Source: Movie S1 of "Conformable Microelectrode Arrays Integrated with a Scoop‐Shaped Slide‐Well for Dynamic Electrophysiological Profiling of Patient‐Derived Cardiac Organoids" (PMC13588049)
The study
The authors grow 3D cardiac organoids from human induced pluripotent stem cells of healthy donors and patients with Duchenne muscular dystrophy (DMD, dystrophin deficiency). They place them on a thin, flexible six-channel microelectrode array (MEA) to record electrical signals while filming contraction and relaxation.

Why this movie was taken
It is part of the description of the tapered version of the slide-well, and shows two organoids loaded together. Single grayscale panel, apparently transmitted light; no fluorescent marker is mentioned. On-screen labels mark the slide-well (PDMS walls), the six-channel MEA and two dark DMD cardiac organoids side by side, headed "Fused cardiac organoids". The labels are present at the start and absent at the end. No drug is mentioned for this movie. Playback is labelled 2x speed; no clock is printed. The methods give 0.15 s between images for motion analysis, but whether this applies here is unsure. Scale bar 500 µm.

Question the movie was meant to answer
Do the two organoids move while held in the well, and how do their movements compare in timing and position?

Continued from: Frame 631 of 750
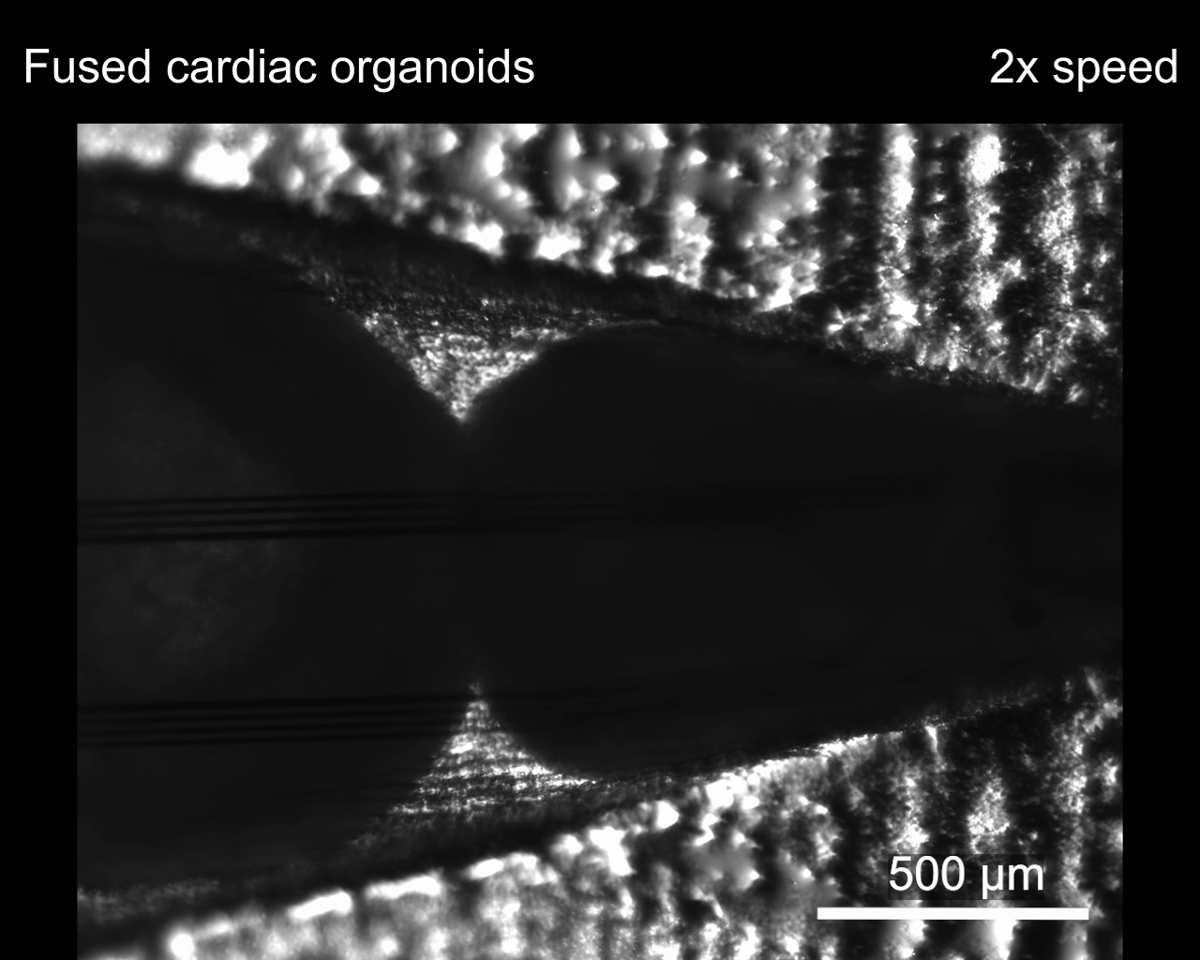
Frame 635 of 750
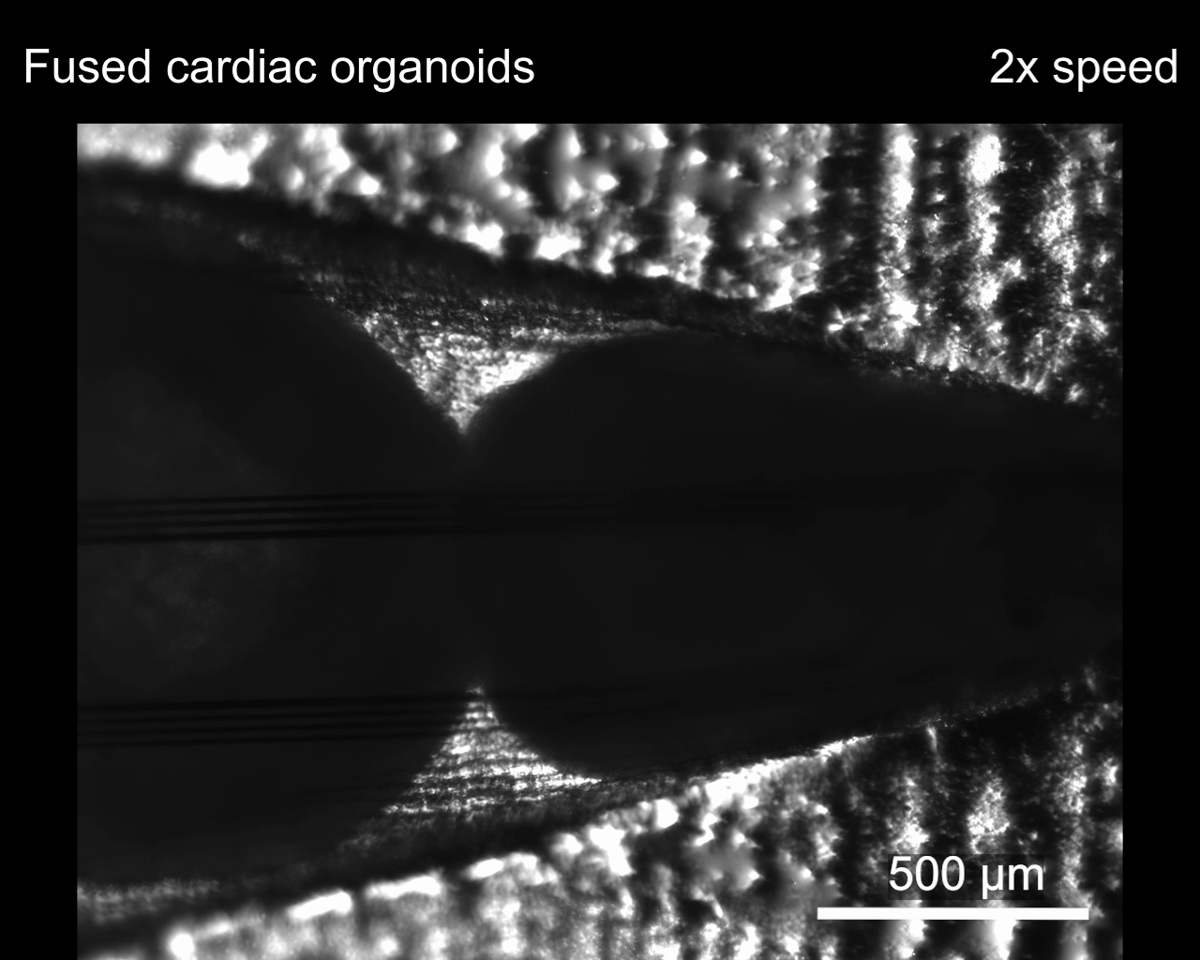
The third contraction is now in full shortening, with both organoids probably still cycling cross-bridges on a shared calcium rise. The narrow-end organoid's shoulder pulls back roughly another 31 µm from the same PDMS wall, and the wedge tip cuts about 20 µm deeper into the neck. The tip makes about two-thirds of that advance by frame 633, and no edge has begun to return. The fast start and early slowing match the second beat, which points to an all-or-none excitation recruiting much the same tissue each time.

The narrow-end organoid's opposite shoulder draws in by only about 7 µm, repeating the lopsided pattern for a third time and further supporting a fixed cause such as wall restraint or tissue arrangement.

The wide-end organoid keeps shortening too: its facing shoulder retreats about another 6–7 µm and its distant slivers widen to most of their full extent. Its neighbour makes most of its own movement in these same frames, having started further behind. That fits activation running from the wide-end organoid to the narrow-end one, though uneven wall restraint could also distort apparent timing and conduction across the neck is not established.

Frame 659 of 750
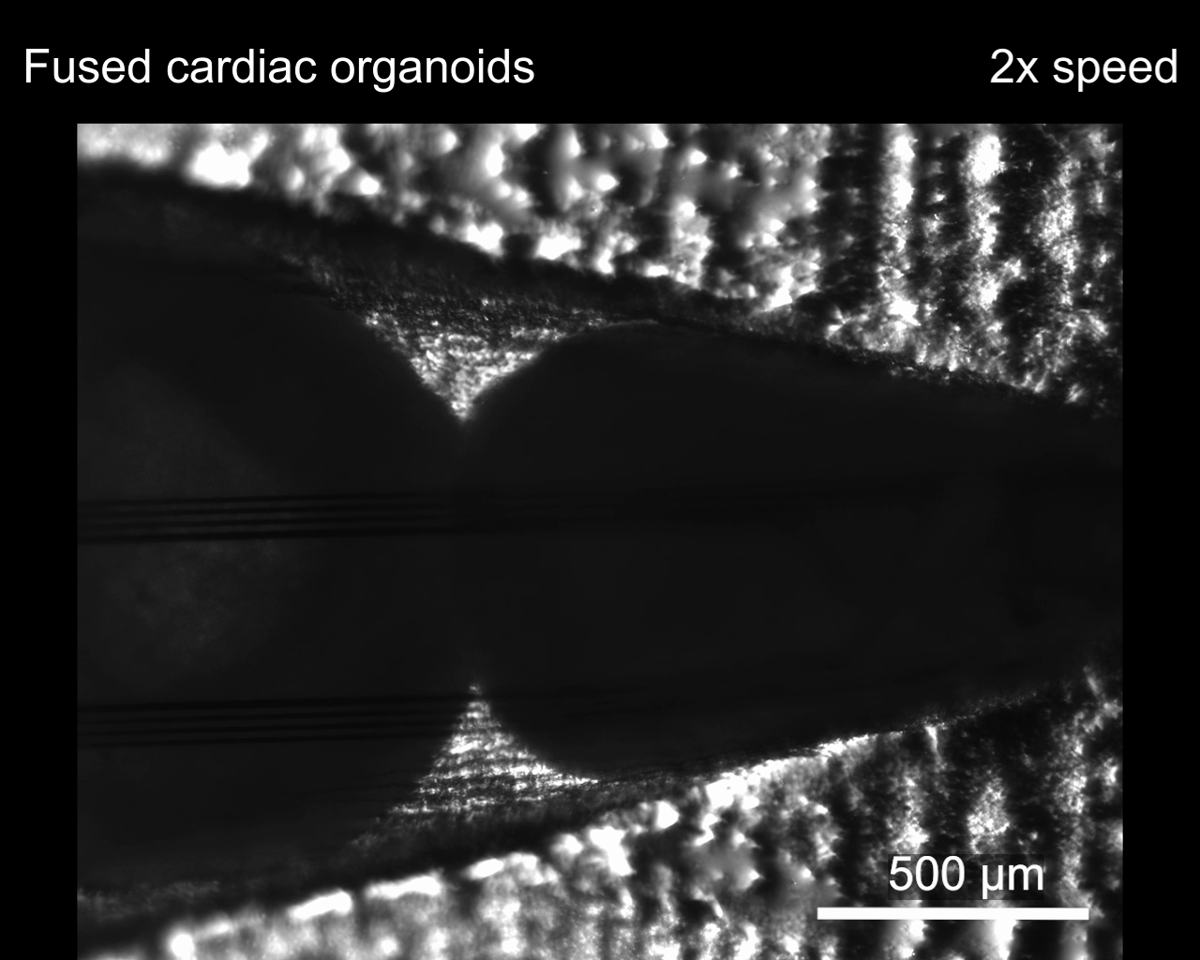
The pair peaks and begins its third relaxation. The narrow-end organoid's shoulder withdraws about another 8 µm and holds near its deepest at about frames 639–643. It then eases back toward the same PDMS wall by nearly 40 µm, and by 659 the wedge tip has retreated roughly 30 µm from the neck, most of it since about 649. This repeated brief plateau and slower return probably reflects calcium reuptake, cross-bridge detachment and elastic recoil. The opposite shoulder reaches about 14 µm, less than a third of that stroke, and peaks a few frames later, near 645–647, as in both earlier beats.

The wide-end organoid refills its distant slivers along both walls. The sliver farthest from the neck starts thinning by about 643, as the narrow-end organoid leaves its peak, and is half closed about six frames before its neighbour's leading shoulder is half recovered. An early start and an early return both fit wide-end tissue running slightly ahead, as it might if the pacemaker lay there. Faster relaxation or wall restraint could also shift the return, so conduction across the neck remains unsettled.

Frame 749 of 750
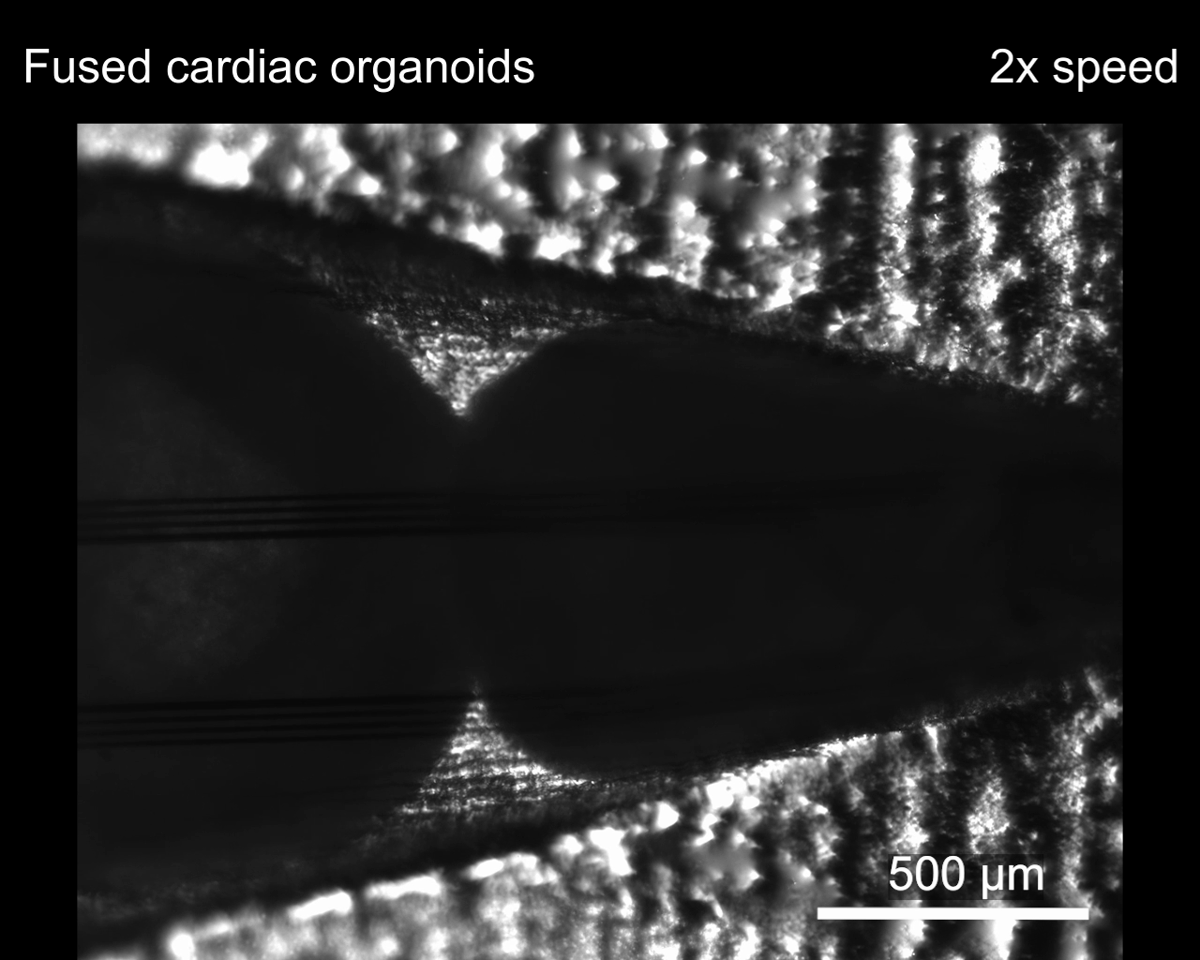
The pair finishes its third relaxation and returns to rest, probably as the last calcium is cleared, the remaining cross-bridges detach and the tissue recoils. The narrow-end organoid's shoulder settles back against the same PDMS wall, closing the thin end of that wedge, and the wedge tip retreats about another 10 µm. Most of this is done by about frame 674, and both organoids then hold their outline to frame 749. At the earlier spacing, a fourth beat would begin only near frame 850, so this silence fits the slow rhythm.

Across the movie, both organoids move while held in the well, in three shared beats 220–230 frames apart. The narrow-end organoid moves most, nearly 50 µm on one side and about 14 µm on the other, while the wide-end organoid moves less at its shoulders but also far from the neck, and starts slightly first in each beat. Recovery is nearly complete, with the resting edges ending about 4–7 µm closer to the walls than at the start, perhaps as the tissue slowly settles. Excitation passing from the wide-end organoid is the likeliest explanation, but the MEA recordings would be needed to show whether action potentials cross the neck. Without healthy tissue here, nothing can be attributed to dystrophin loss.

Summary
Two DMD cardiac organoids beat slowly and together against the tapering walls of the PDMS well. In cardiac tissue, spontaneous depolarisation spreads through gap junctions and raises calcium; sarcomeres shorten, then relax as calcium is cleared. Here only the shortening and relaxation are visible.

The pair rests until about frame 177, then contracts. Shortening takes about 10 frames, the peak falls near 187–189, and relaxation is mostly done by 213, with a slow tail. Later beats begin near frames 398 (peak 407–411) and 629 (peak 639–643), returning close to rest by about 443 and 674. No other beat occurs. Onsets are about 220 and 230 frames apart; if the images are 0.15 s apart, as in the methods, that is roughly 15–16 s, but this is not confirmed. Fast shortening, brief plateau and slow return recur with nearly the same stroke, probably reflecting a repeatable calcium transient. The outline at 749 is close to that of frame 1, with resting edges some 4–7 µm nearer the walls.

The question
The movie answers largely. Both organoids move while held: compare rest (frames 617, 749) with frames 177–193, 399–415 and 629–647. They share all three beats and all the rests.

Timing differs slightly. At the first displaced frames (177 and 629) the wide-end organoid's shoulder has moved about 1 µm and its neighbour's not at all; at 399 it has made a third of its stroke and its neighbour under a tenth. Much of the wide-end organoid also returns earlier.

Position differs more. The narrow-end organoid's shoulder withdraws nearly 50 µm from one wall but only about 14 µm on the opposite side, where it also peaks about 4–6 frames later. The wide-end organoid's shoulders withdraw about 15–20 µm on both sides, and gaps open along its far margins. It probably contracts actively and starts first. Electrical coupling remains unshown.

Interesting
1. The wide-end organoid probably leads. Its edges move first in all three beats, and its paler centre dims at the same early moments, as thickening tissue would. The pacemaker could lie there, with conduction delayed at the neck. Confidence is moderate for the mechanical lead, low for an electrical one, because the lead is only one or two frames and wall restraint could distort timing. Separate cardiac spheroids can also synchronise through a shared movable surface without touching [PMC8313529], so one organoid could trigger the other mechanically. MEA activation times on both sides, calcium imaging and gap-junction block would separate these; cutting the neck would show whether each beats alone.

2. The narrow-end organoid contracts lopsidedly in every beat, with a smaller and later stroke on one side. Fixed wall restraint, uneven muscle arrangement or later activation could cause this. I am confident of the pattern, not the cause. Turning the organoid over, filming it unconfined, then staining its sarcomeres would help.

3. The pair beats slowly with similar intervals, suggesting one dominant pacemaker. In the study's companion movie, a single untreated DMD organoid at the same labelled speed beats about every 190–220 frames, so the slow rate need not come from pairing two organoids. Confidence is moderate for a shared trigger but low for regularity, from two intervals. Longer recordings and pacing would test it; matched healthy or dystrophin-corrected organoids would test any DMD effect.

